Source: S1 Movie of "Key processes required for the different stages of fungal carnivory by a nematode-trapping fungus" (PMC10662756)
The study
The authors expose the nematode-trapping fungus Arthrobotrys oligospora, grown on low-nutrient agar, to the nematode Caenorhabditis elegans, profile its gene expression over time, and delete selected fungal genes to test their part in predation. This species forms traps of the adhesive-net type.

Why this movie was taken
It shows the wild-type fungus (strain TWF154) with nematodes, as the reference for similar movies of two gene-deletion mutants, sso2 and tep1. In the related counting assay, about 200 worms were added to induce traps; 24 h later, 50 young adults were added for 10 min. Whether the movie used exactly this set-up is not stated. Single panel, light microscopy, no fluorescent marker; nothing in the frames is labelled. The printed clock runs from 00:00:00 to 00:02:05, presumably h:min:s (about 2 min). The field of view differs between the first and last frames. Scale bar 500 µm.

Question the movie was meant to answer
What happens when a nematode moves among the hyphae and traps of the wild-type fungus?

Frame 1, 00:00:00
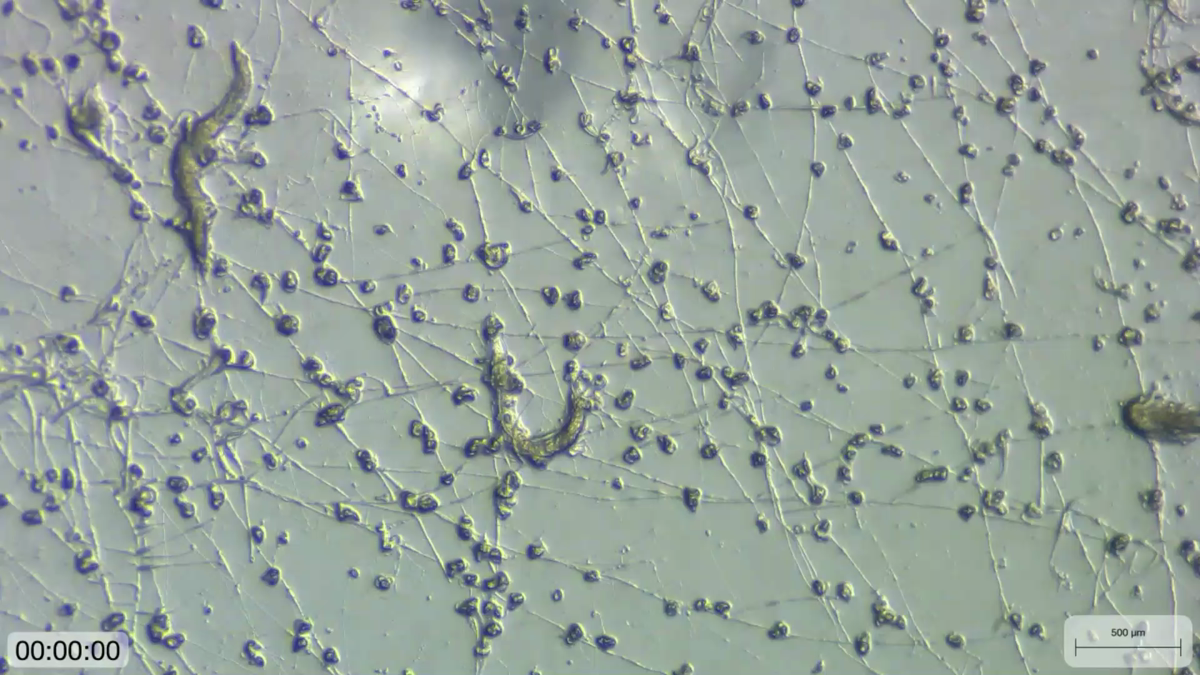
The fungus is already armed: its thin hyphae cross the agar as a sparse network studded with hundreds of compact looped bodies, the adhesive nets. In other work, starved *A. oligospora* senses nematode signals such as ascarosides and responds by growing curved branches that fuse into loops. The trap cells secrete a sticky layer that holds a worm on contact. The fungus then pierces the cuticle and digests the prey over hours, so a two-minute movie can test capture but not consumption. As the reference for the *sso2* and *tep1* mutants, it asks whether wild-type traps can hold a struggling worm. Sso2 belongs to a family of membrane-fusion proteins used in secretion, so the mutants probably probe how the adhesive is delivered or what it contains.

Trap induction is clearly well advanced, since nets sit at close intervals along most hyphae and leave a roughly millimetre-long adult little room to pass without touching one. The U-shaped worm has traps clustered against both ends and along its flank, and the extended worm near it also touches several. These animals are probably already held, but a single frame cannot separate adhesion from chance contact, nor a live worm from a dead one; movement will tell.

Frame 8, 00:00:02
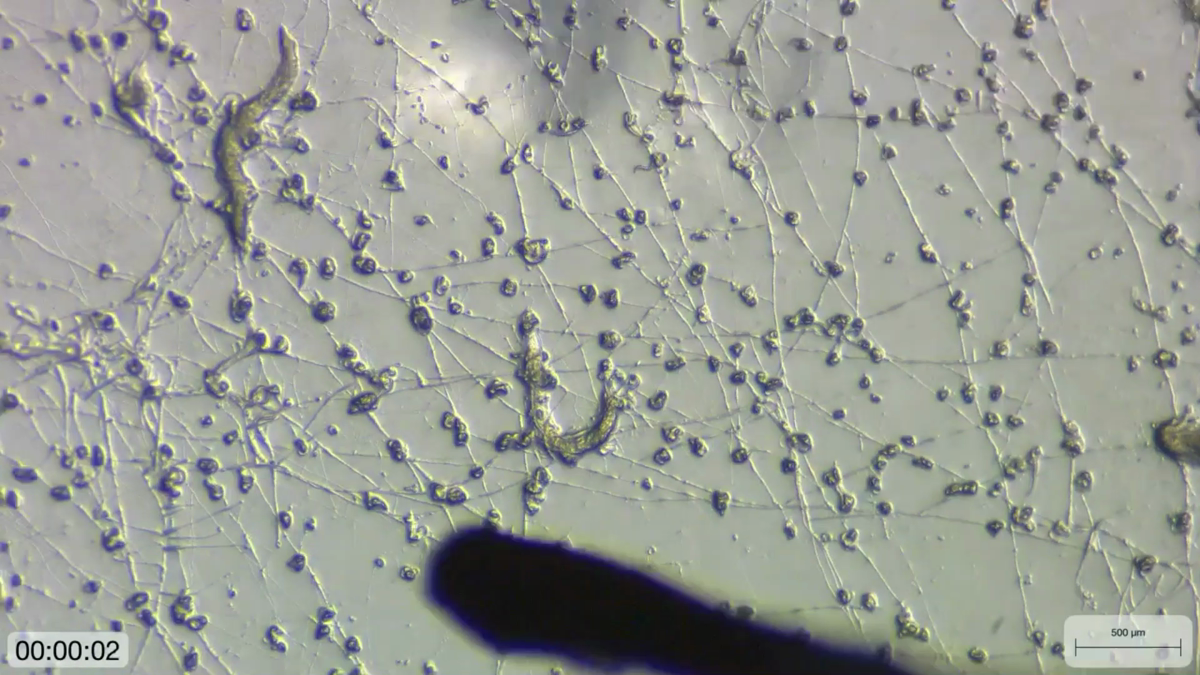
The worms already in the network are not struggling. Over these two seconds the U-shaped animal and the extended one near the left edge keep their posture and their contacts with the same traps. A healthy adult crawling on agar usually completes a good part of a body bend in that time, so both are probably immobilised or dead, perhaps prey from the earlier trap-inducing batch. The U-shaped worm's coarse, streaked interior would fit hyphae growing inside it, though this magnification cannot show that. This shifts my first reading: these animals look more like the aftermath of capture than a live test of the adhesive, although two seconds could also catch a pause.

The fungus shows no response of its own; hyphae, traps and worms shift together because the field moved. The opaque, blunt object entering below the U-shaped worm is far thicker than a nematode and is probably a worm pick bringing fresh prey, but no animal has visibly left it yet.

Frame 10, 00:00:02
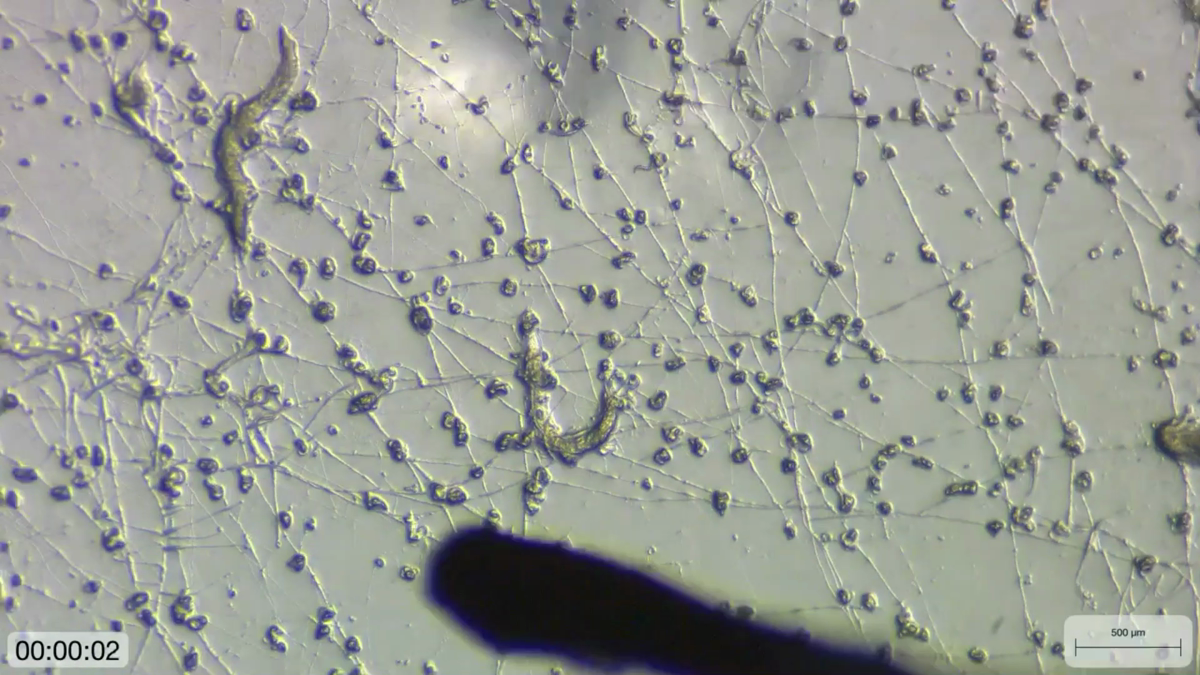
Nothing new about the fungus or its prey can be read here: the movie records one image per second, and this view is still the same recorded moment at 00:02. The unchanged worms, traps and hyphae, and the resting pick, are therefore no evidence that the prey is dead or firmly held, or that the pick has stopped, and no fresh animal has left it.

The still view does add some context for the earlier "aftermath" reading. Toward the left edge, below the extended worm, the hyphae form a much denser tangle than the open network elsewhere, with pale, strap-like pieces among them. This could be where the fungus has already consumed earlier prey and put the nutrients into local growth, but agar scratches or a naturally crowded patch of mycelium could look similar.

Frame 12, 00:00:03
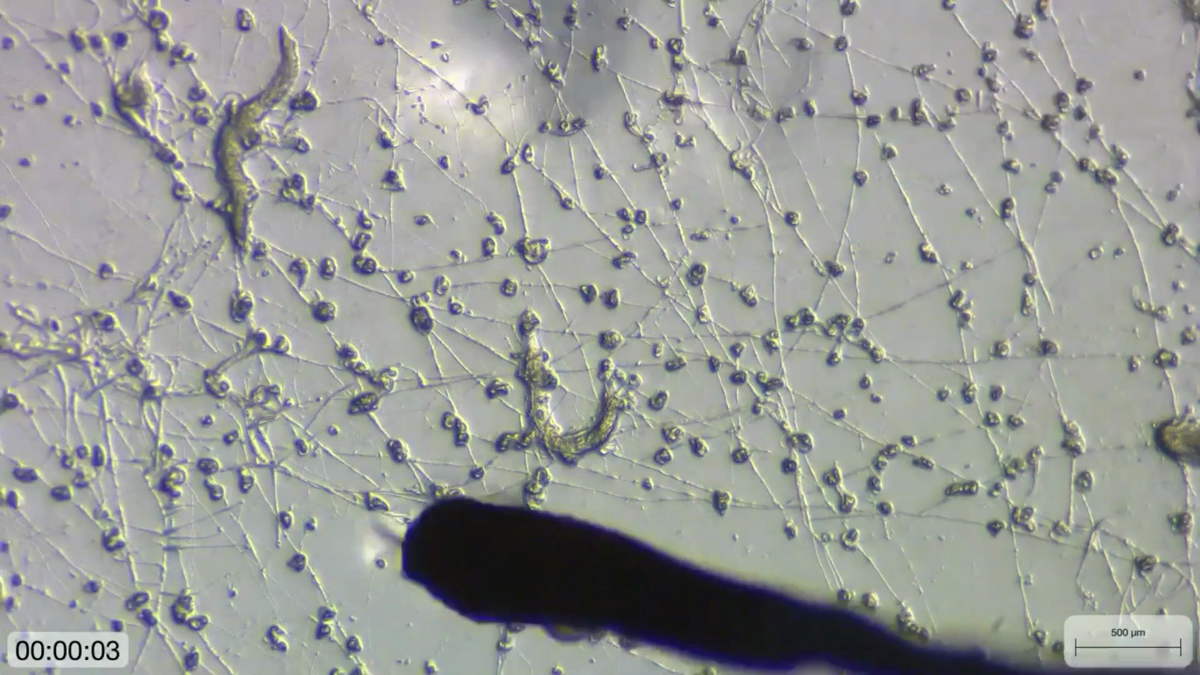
The fungus and its two worms are unchanged, although the pick has now probably reached the agar: its edge is sharper, close to the focal plane of the hyphae, and a bright, distorted patch has appeared at its tip, as if the surface were dented or wetted there. The traps and hyphae beside it keep their positions, so the network is not visibly dragged along.

The U-shaped worm, only about 200 µm away, does not flinch. *C. elegans* often reverses or speeds up when its plate is tapped, so this stillness slightly favours dead or paralysed prey. It is weak evidence, since the pick has not touched the animal and about a second has passed.

The pale streak at the tip and a small brownish bulge along the pick's lower edge could be a worm being delivered, but agar, fluid or a partly hidden trap would look similar. No fresh animal is clearly crawling yet, so capture remains untested.

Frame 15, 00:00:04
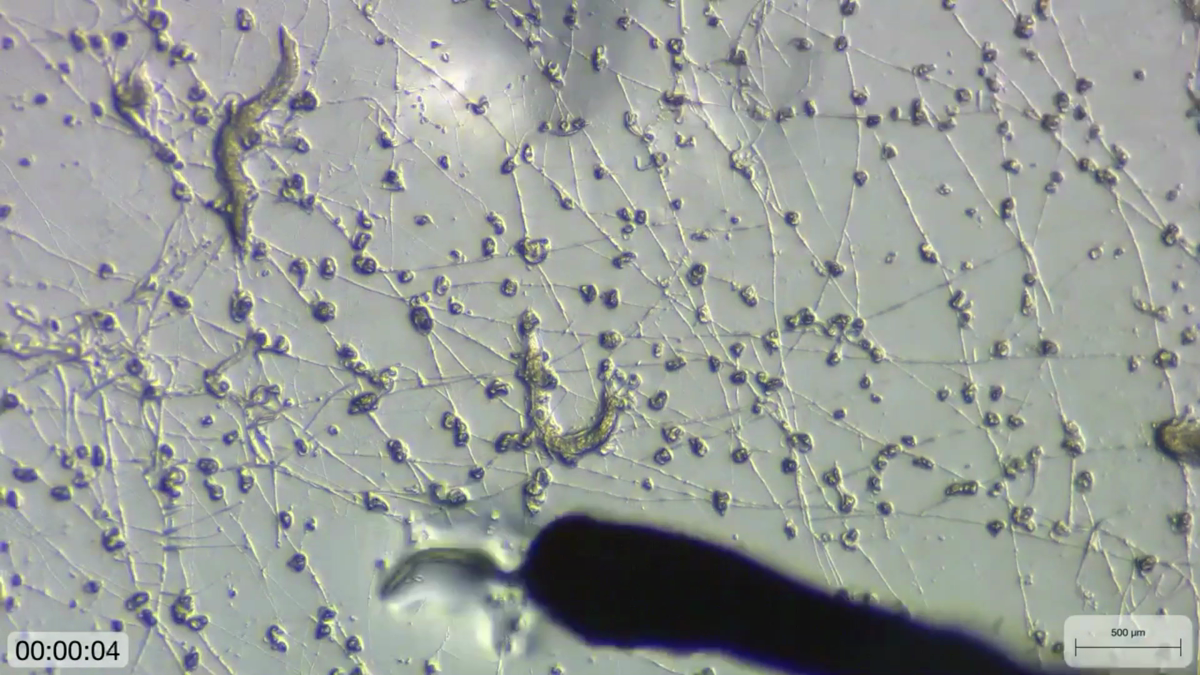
A fresh nematode has now reached the network, so the live test of capture can begin. As the pick pulls back, a smooth, curved worm lies exposed at its tip, with about 0.6-0.7 mm of body visible and one end still meeting the pick or hidden by it. This supports the earlier guess that the pale streak at the tip was prey being delivered.

The worm lies in a bright, rough-edged patch, probably fluid, bacterial paste used to pick it up, or dented agar. Any of these could keep its cuticle off the trap adhesive for a moment, and the distortion hides whether a trap already touches it. The worm appears in only one view, so its curve cannot yet be called crawling or struggling.

The U-shaped and extended worms keep their postures even as the pick withdraws nearby, again slightly favouring dead or paralysed prey. The surrounding hyphae and traps hold their positions.

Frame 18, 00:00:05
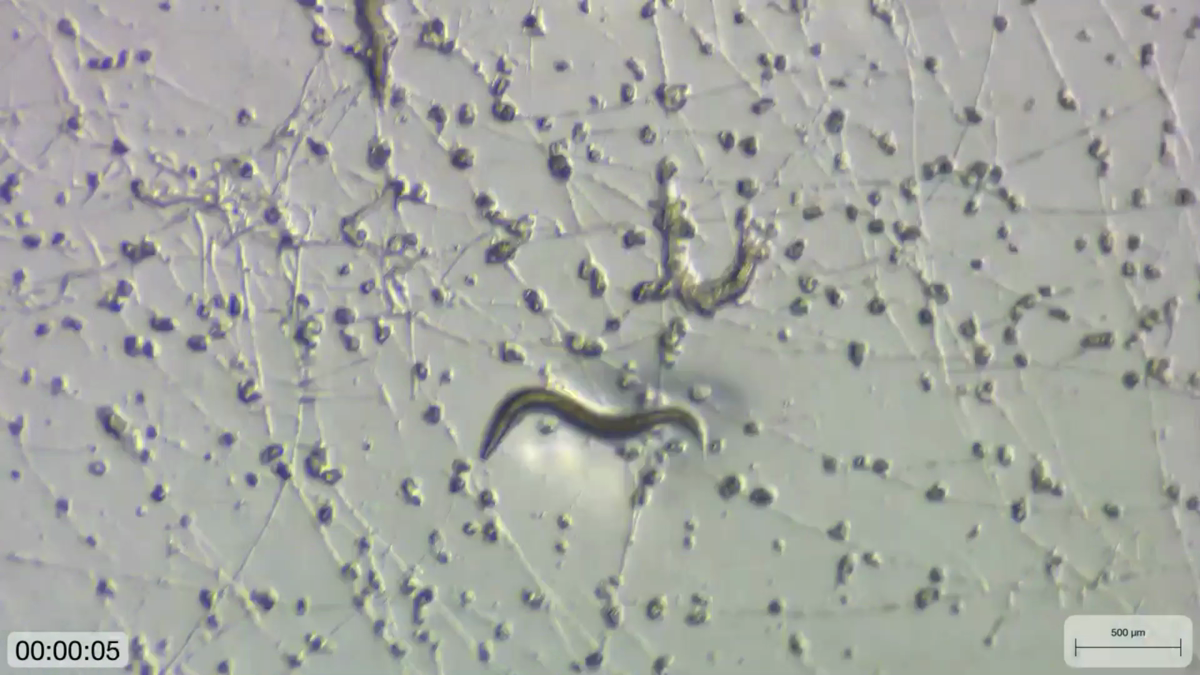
The fresh worm is now off the pick and lies alone among the traps, so the live test of capture has begun. Its whole body shows, roughly 1.2 mm long and so adult-sized, with a smooth outline and a dark, continuous interior. The coarse, streaked U-shaped animal looks very different, which supports reading that one as older prey.

Measured against the U-shaped worm and its traps, the new worm's exposed end is about 0.15 mm farther from where the pick was, and its single curve has become an S. Alternating bends are how *C. elegans* crawls, so it is probably alive and moving, but the withdrawing pick could also have reshaped it, and the jump may hide a cut.

Several traps lie against or very near its flank, mostly toward the thin, tail-like end. Adhesion cannot be judged until the worm pulls against them; fluid or a dent in the agar around it could still delay contact.

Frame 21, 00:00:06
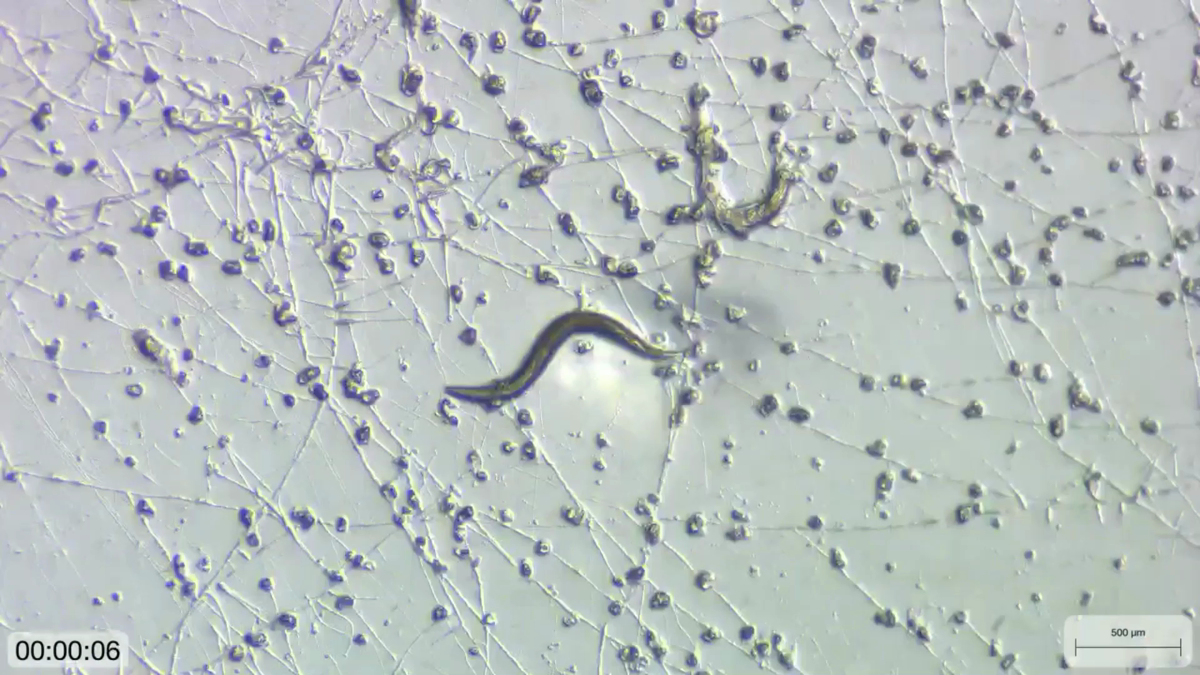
The fresh worm is alive and crawling, and no trap has yet stopped it. Relative to the U-shaped worm and neighbouring traps, its leading end has advanced about 0.35 mm and its thin tail about 0.25-0.3 mm. The main bend stays at nearly the same spot on the agar while the body slides through it, as expected when muscle contractions pass from head to tail and push against the surface. This makes reshaping by the pick an unlikely explanation for its posture.

The tail has been drawn forward past several close traps without visibly dragging them. Fluid or dented agar may have prevented firm contact, or those traps may simply not have touched the cuticle. The front of the body now lies across or against a small trap cluster, making this a better test of adhesion. The advance appears as one jump with a refocus, so its speed is uncertain and a brief snag could be missed.

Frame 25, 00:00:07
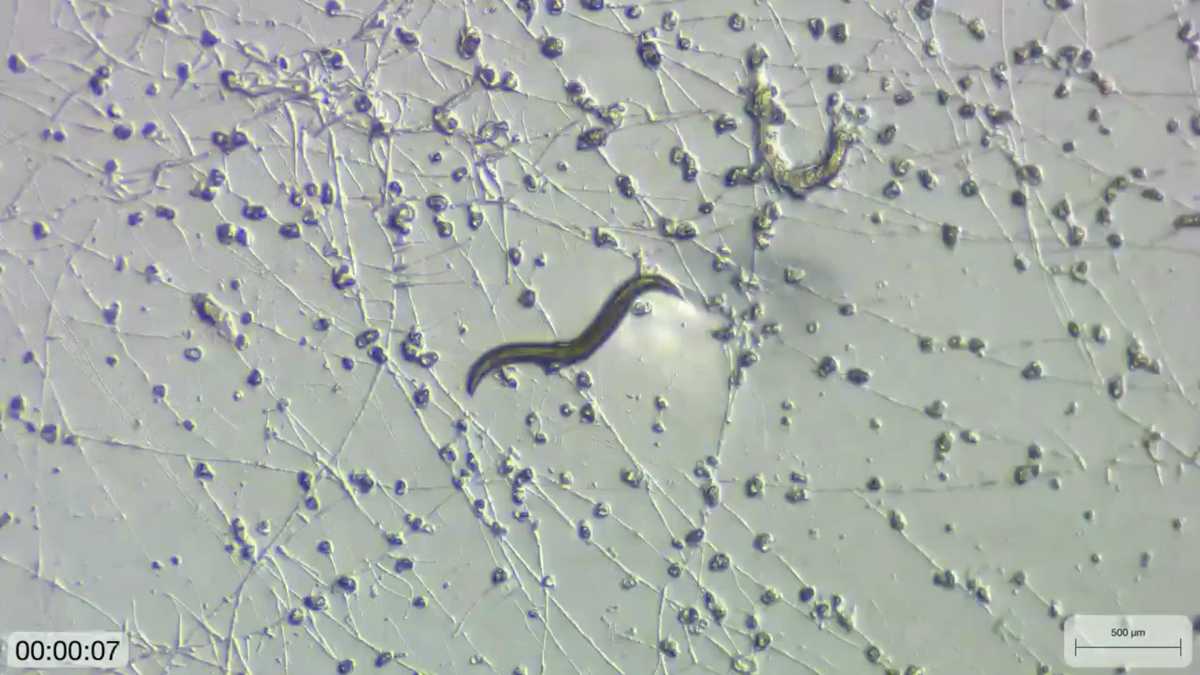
The fresh worm is still crawling freely; the traps touching it have not yet built up enough grip to stop it. Measured against fixed traps, both ends advanced about 0.25 mm in this one second, so the body moved as a whole at an ordinary crawling pace, with no sign of one end being pinned while the rest stretched or thrashed. The rear bend again holds its place on the agar as the body slides through it, and the head has begun a new bend around a small trap, continuing the crawling wave.

The front cluster I called a better test of adhesion has not held: the midbody now lies across or against it, with no obvious displacement. The body may be passing over it without firm contact, perhaps with fluid still on the cuticle, or adhesion may need longer contact or several traps pulling together. With one image per second, only a snag shorter than a second could have been missed.

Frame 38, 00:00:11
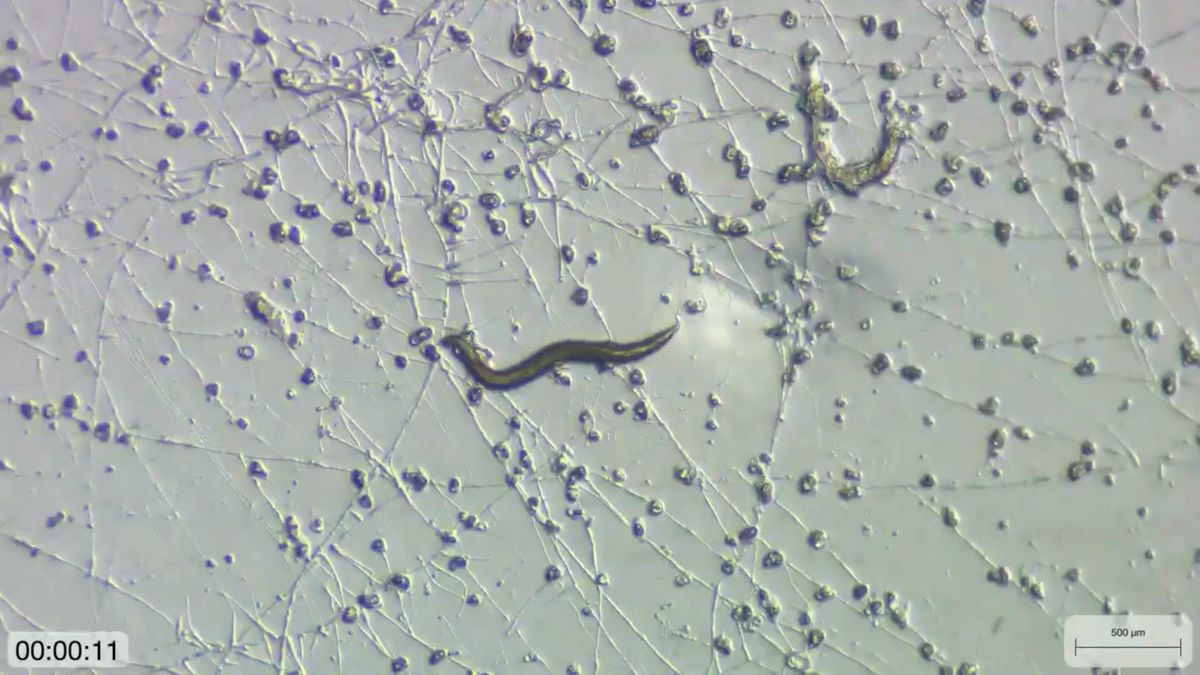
The fungus may have made its first catch: the worm's forward progress stops as its front end crosses a compact cluster of three or four trap loops. It crawled freely until about 00:09, its head advancing roughly 0.4 mm and meeting the cluster. By 00:10 the head tip pokes a little under 0.1 mm beyond these traps, and at 00:11 it has drawn back slightly instead of going on, so the neck now lies across the cluster and its outline there is rough. The centre of the body, which had been moving at about 0.2 mm/s, slows to about 0.01 mm/s.

The worm is not paralysed, because its tail still swings about 0.1 mm sideways. A moving body behind a fixed neck is what local adhesion would produce, probably as trap glue bonds to the cuticle and anchored hyphae resist the pull. Several loops gripping together, beyond the disturbed agar where the worm was placed, could explain why this contact works when earlier ones did not.

The traps have not been visibly pulled, so a pause or the start of a reversal remains possible. Pulling back without breaking free would settle it.

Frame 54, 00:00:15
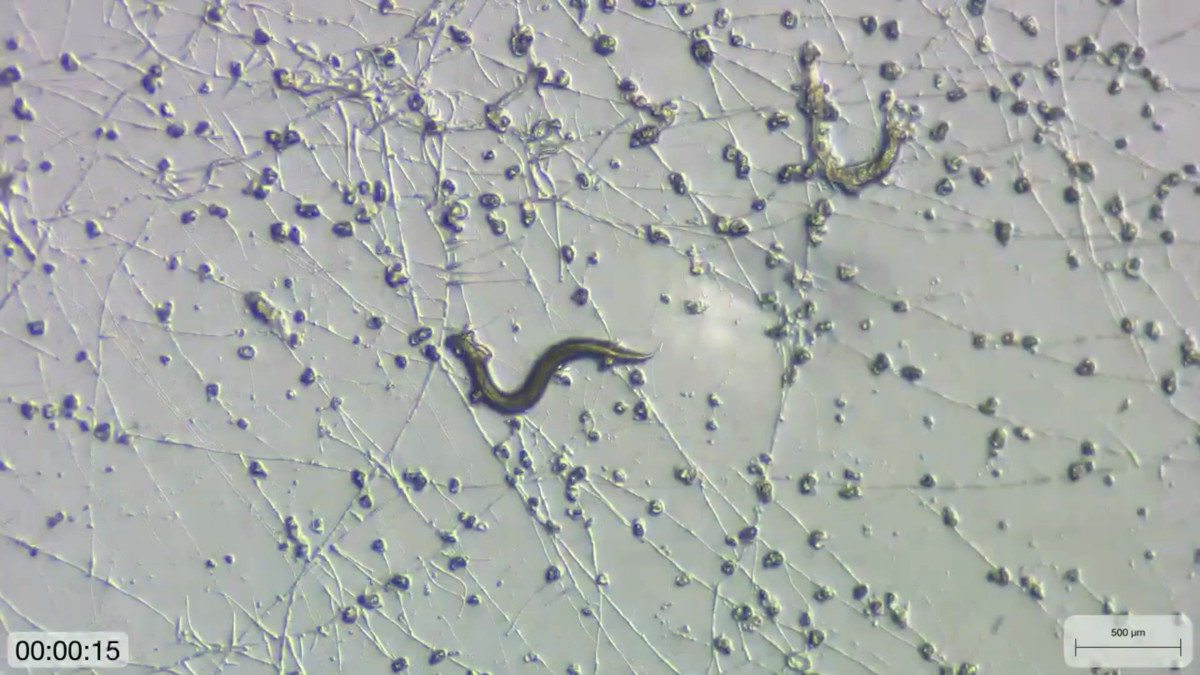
The fungus's hold on the worm's head now looks more likely to be real adhesion. The head has stayed within about 0.05 mm of the same trap group for roughly four more seconds, while the body behind it kept working. After about a second of near-stillness, the front bend deepened by some 0.1 mm and the tail came closer, shortening the head-to-tail distance from about 1.1 to 0.95 mm. Body-wall muscles are probably still driving a forward wave, which buckles the body because the head cannot advance.

An early reversal, which I left open, is now less likely, since it should have carried the tail away from the head. In the last second the bend relaxes slightly and the tail slips back about 0.05 mm, perhaps the first backward effort or just muscles easing. The traps do not visibly shift, so the anchoring hyphae have not yielded, but a blocked head could also buckle the body. Only a firm backward pull would distinguish glue from an obstacle.

